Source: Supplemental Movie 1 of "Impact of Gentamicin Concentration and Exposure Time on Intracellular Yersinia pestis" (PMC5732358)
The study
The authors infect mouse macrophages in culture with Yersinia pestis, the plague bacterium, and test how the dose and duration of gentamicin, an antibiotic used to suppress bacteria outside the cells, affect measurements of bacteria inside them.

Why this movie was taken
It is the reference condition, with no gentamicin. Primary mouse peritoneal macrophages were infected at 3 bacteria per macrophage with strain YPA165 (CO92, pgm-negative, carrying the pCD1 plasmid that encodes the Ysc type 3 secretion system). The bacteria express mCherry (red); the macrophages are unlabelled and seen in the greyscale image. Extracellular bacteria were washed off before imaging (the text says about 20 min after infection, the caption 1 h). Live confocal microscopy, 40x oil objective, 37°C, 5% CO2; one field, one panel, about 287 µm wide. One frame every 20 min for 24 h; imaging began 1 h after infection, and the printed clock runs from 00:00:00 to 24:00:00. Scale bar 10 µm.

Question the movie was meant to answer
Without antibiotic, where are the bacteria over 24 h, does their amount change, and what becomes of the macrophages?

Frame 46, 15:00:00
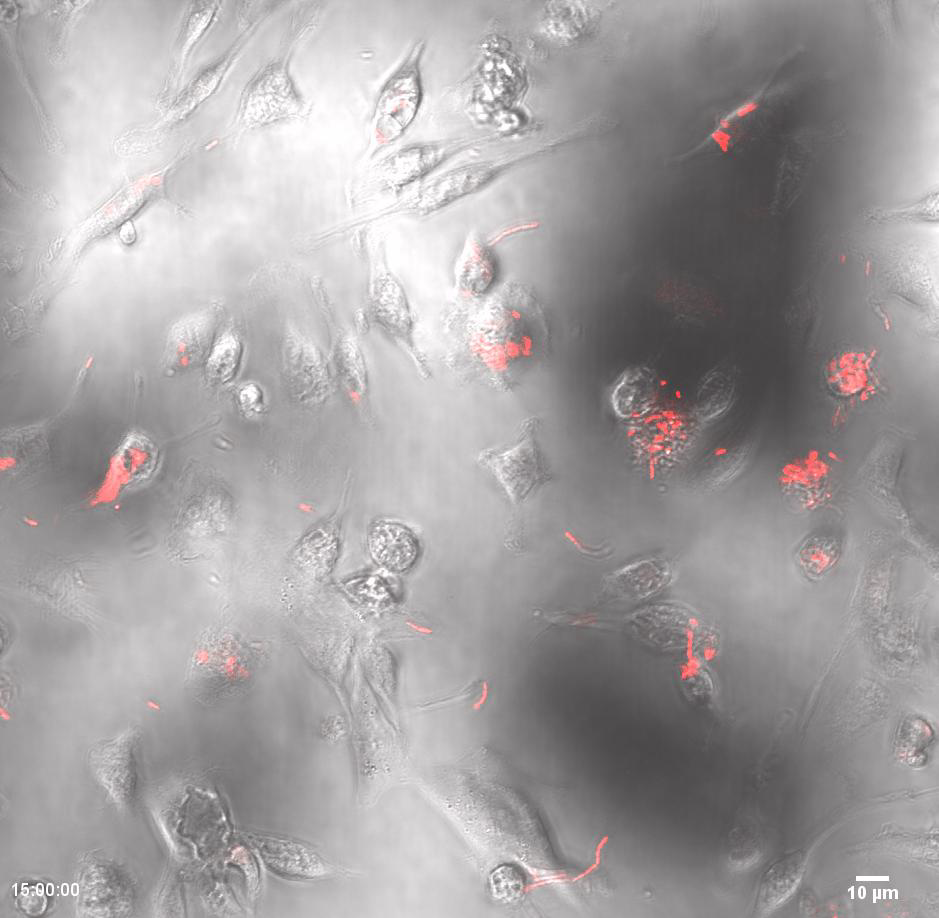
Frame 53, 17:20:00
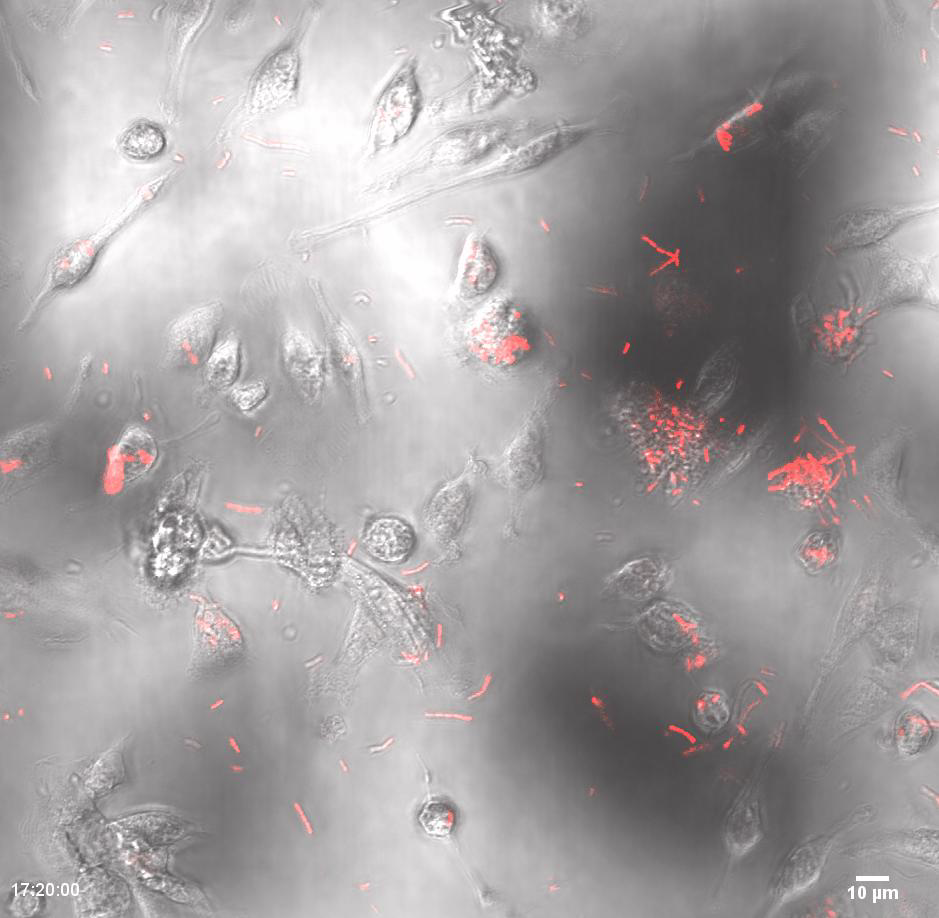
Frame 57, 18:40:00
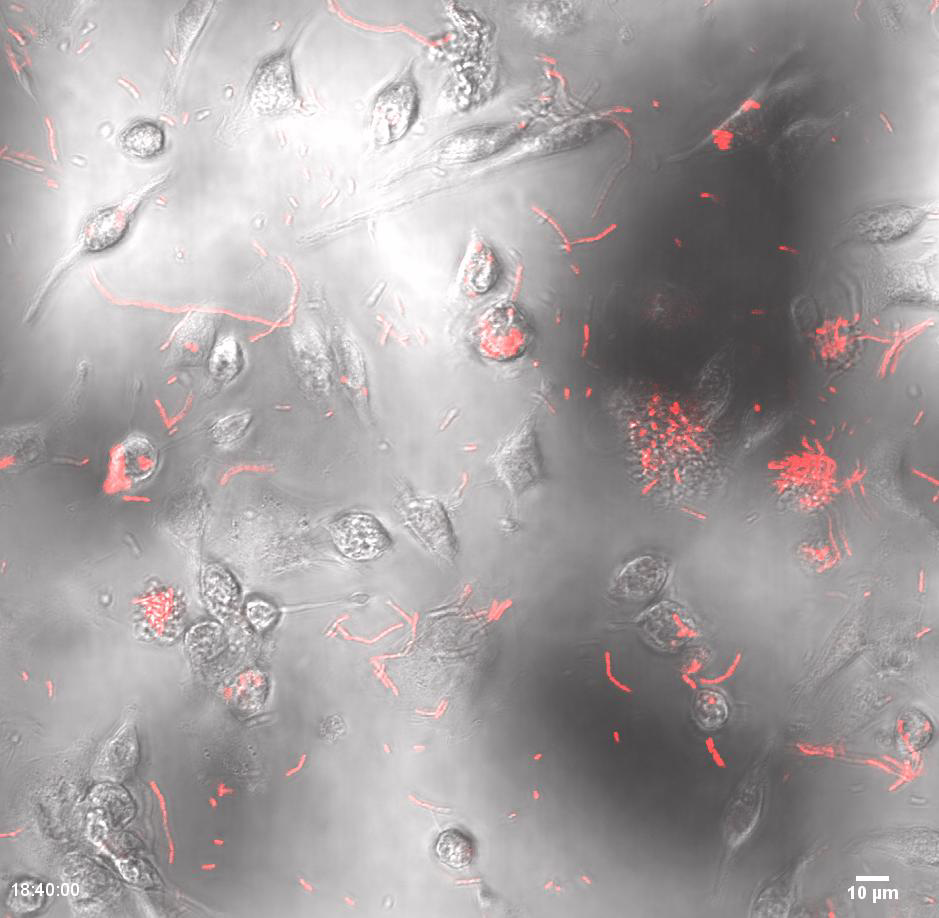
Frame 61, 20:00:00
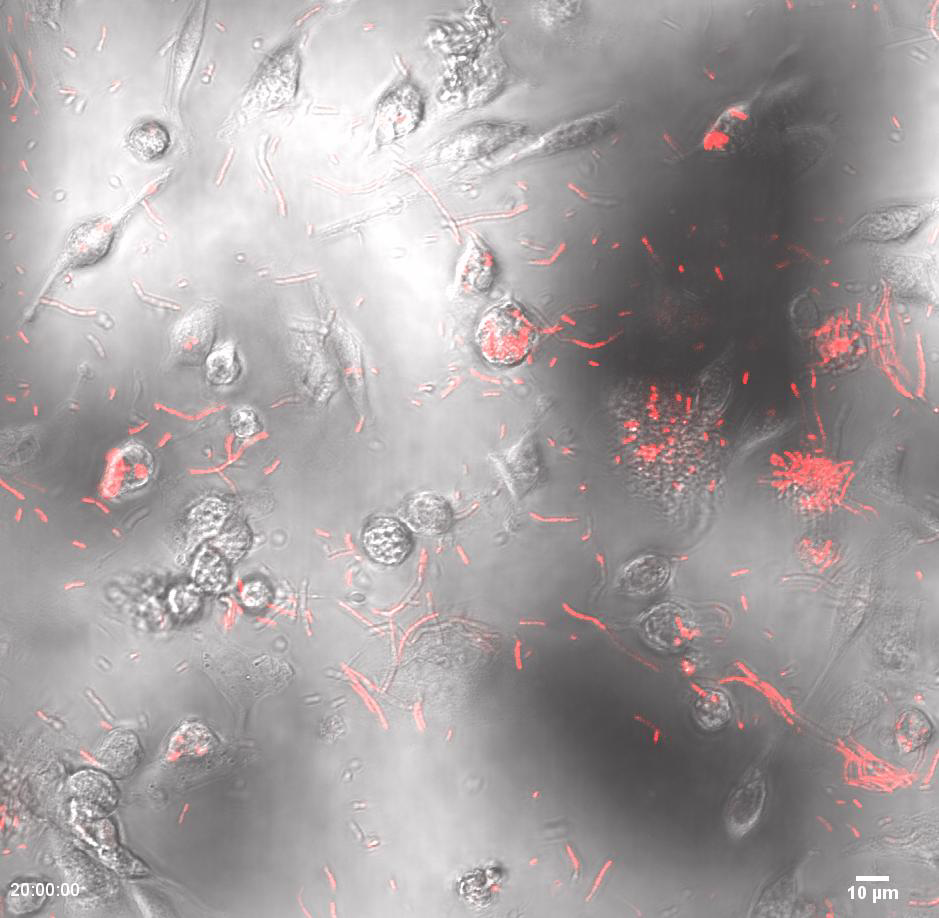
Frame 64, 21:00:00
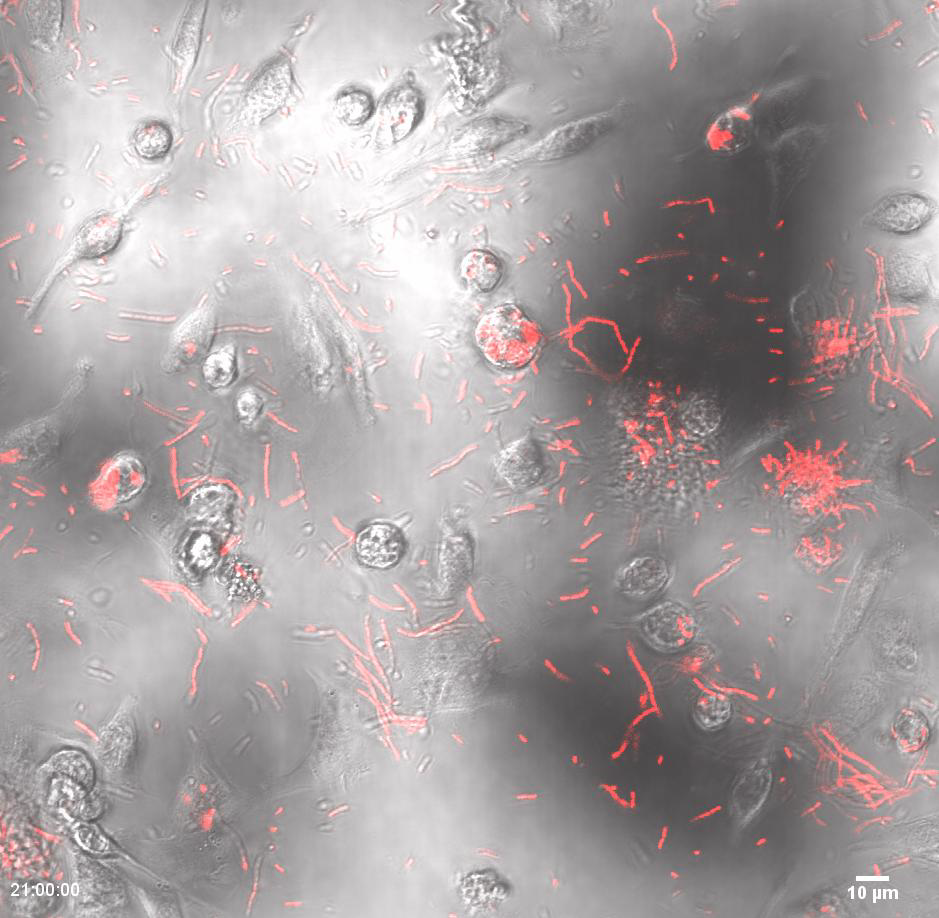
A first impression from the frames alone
One host-derived colony becomes a spatially sectored mix of mCherry-bright and dark rods, while its neighbour stays almost uniformly bright. Frames: from about 15:00, and clearly from 17:20, this mass contains many rod-sized bodies in transmitted light, only some with mCherry. The bright rods concentrate in the upper half and the lower half is mostly dark, a pattern that persists to 24:00. The cluster about 40 µm away is mostly bright throughout, so illumination or late medium conditions alone do not explain it easily. Inference: a bacterium that lost or silenced the reporter may have founded much of this colony, leaving clonal sectors. Alternatives are dead or metabolically inactive bacteria, slow mCherry maturation in fast growers, or a tilted colony with its lower part out of the fluorescence plane. If real, mCherry area undercounts bacteria unevenly from host to host, which is more serious than a uniform undercount.

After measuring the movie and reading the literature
Dark bacteria are probably outside the focal slice
One clump of plague bacteria looks part red and part colourless, most likely because the fluorescence image is a thinner slice than the ordinary-light image; nothing in the movie singles out a colourless family of bacteria, but for this clump neither cause could be tested directly.

The limits first. This movie has one plane, so the clump in question (A) can never be refocused and no dark rod in it can be shown to carry mCherry. The closest test available came out against my reading: across 32 frames, A's red area did not fall when its grey image blurred (rho -0.11). I have lowered the probability of the optical explanation to about 75%.

When infected macrophages burst, each leaves a mass of plague bacteria. The reader saw that A is part red, part colourless, beside a mostly red neighbour, and proposed that a bacterium that lost the reporter founded part of it.

The appearance is real in this 1 mass. Grey-only rod-sized bodies are plain, red covers about a fifth of A or less in most late frames against about 0.6 of its neighbour, and the upper half is redder in 21 of 21 frames from 53 on. Shading of the transmitted image does not make the bias. The fine pattern is not fixed: red places change from frame to frame, partly because rods move.

Why some are grey is inferred. One colony at left (1 of 1 event followed) is red at frame 60, almost wholly grey and visibly blurred at 61, and red again at 62-63 (170, 3, 59, 209 µm2). One filament profiled runs red, grey, red; its grey stretch at frame 66 is mostly red at 68. So in this movie reporter-positive bacteria can look grey when out of the slice. That agrees with a documented property of confocal microscopes: the transmitted detector has no pinhole and keeps out-of-focus light. Inside A, space agrees where time did not: redder patches are sharper in 16 of 16 frames (rho 0.45, 143 non-independent tiles), and the dark lower edge is blurrier than the core.

Reporter loss stays possible at about 10%: the reporter is on a plasmid, the medium lists no selecting drug, and some grey bodies in A's middle are fairly sharp. Host granules are a further rival; a sharp, mostly grey granular body sits near the left colony.

Video2 is a weak test: compact bright clumps, none spread. The paper counts fluorescent area per field and does not mention non-red bacteria in the passages read; Figure 1C itself shows grey rods at 24 h. What remains is a practical caution: single-plane red area can miss bacteria outside the plane. I measured this in one colony and one filament, and only infer it for A. It is ordinary optics, not new biology.

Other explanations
Clonal reporter loss or silencing, about 10%: for, plasmid reporter (pGEN222::mCherry), no selecting drug listed in the imaging medium, persistent upper/lower bias in 21 of 21 frames, and A's dips not tracking sharpness. Against, tiles test positive in 16 of 16 frames, rebound of red within 20-40 min (bears on movement as much as on genes), and colony C and the filament show the same look reversibly. Reporter-negative rods outside focus cannot be told apart. 
Host granules or debris, about 8% as main cause: for, grey granules beside red at frames 36-38, and a sharp, granular, mostly grey body with few red spots near colony C at frames 63-67. Against, rod shapes at A's margin and expansion. 
Dead or inactive bacteria, about 4%: textured area grows several-fold, though viability is untested. 
Slow mCherry maturation, about 3%: B grows comparably and is bright. 
Display or shading: red clips over bright background, but A's background of 100-140 leaves adequate range.

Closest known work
Nearest: PMC4546172 (opened), which states that a confocal transmitted detector has no pinhole and keeps out-of-focus light; same cause, plant cells. Left as new: only the instance in this movie. 
PMC4234255 (opened): plasmid reporters in Y. pestis and other agents can be poorly maintained; general form of the reader's concern, no dark sectors found in the passages read. 
PMC4619670 (opened): same group's pGEN222 strains in macrophages; no reporter loss in passages read. 
PMC13689436 (opened): chromosomal versus plasmid near-infrared Y. pestis, chromosomal called more stable. 
PMC10478088 (opened): heterogeneous Listeria outcomes in macrophages. 
PMC6604956 (abstract only): rapid GFP plasmid loss in E. coli O157:H7.

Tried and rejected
Frame-by-frame red versus sharpness in A: negative, 32 frames, so the dips are not claimed as focus changes. Red-mask persistence: confounded by movement. Automatic medium-rod segmentation: 29 objects, 18 grey-only, several not clear rods; no dark-rod rate claimed. Its grey-only contrast (median 0.034) is only a little below red (0.039), so it does not itself separate focus. Global focus measure rises smoothly with bacterial texture and shows no jump. Weak-red test suggestive only. "Debris" and uninfected-cell boxes in checks are poor controls because bacteria or red enter them.

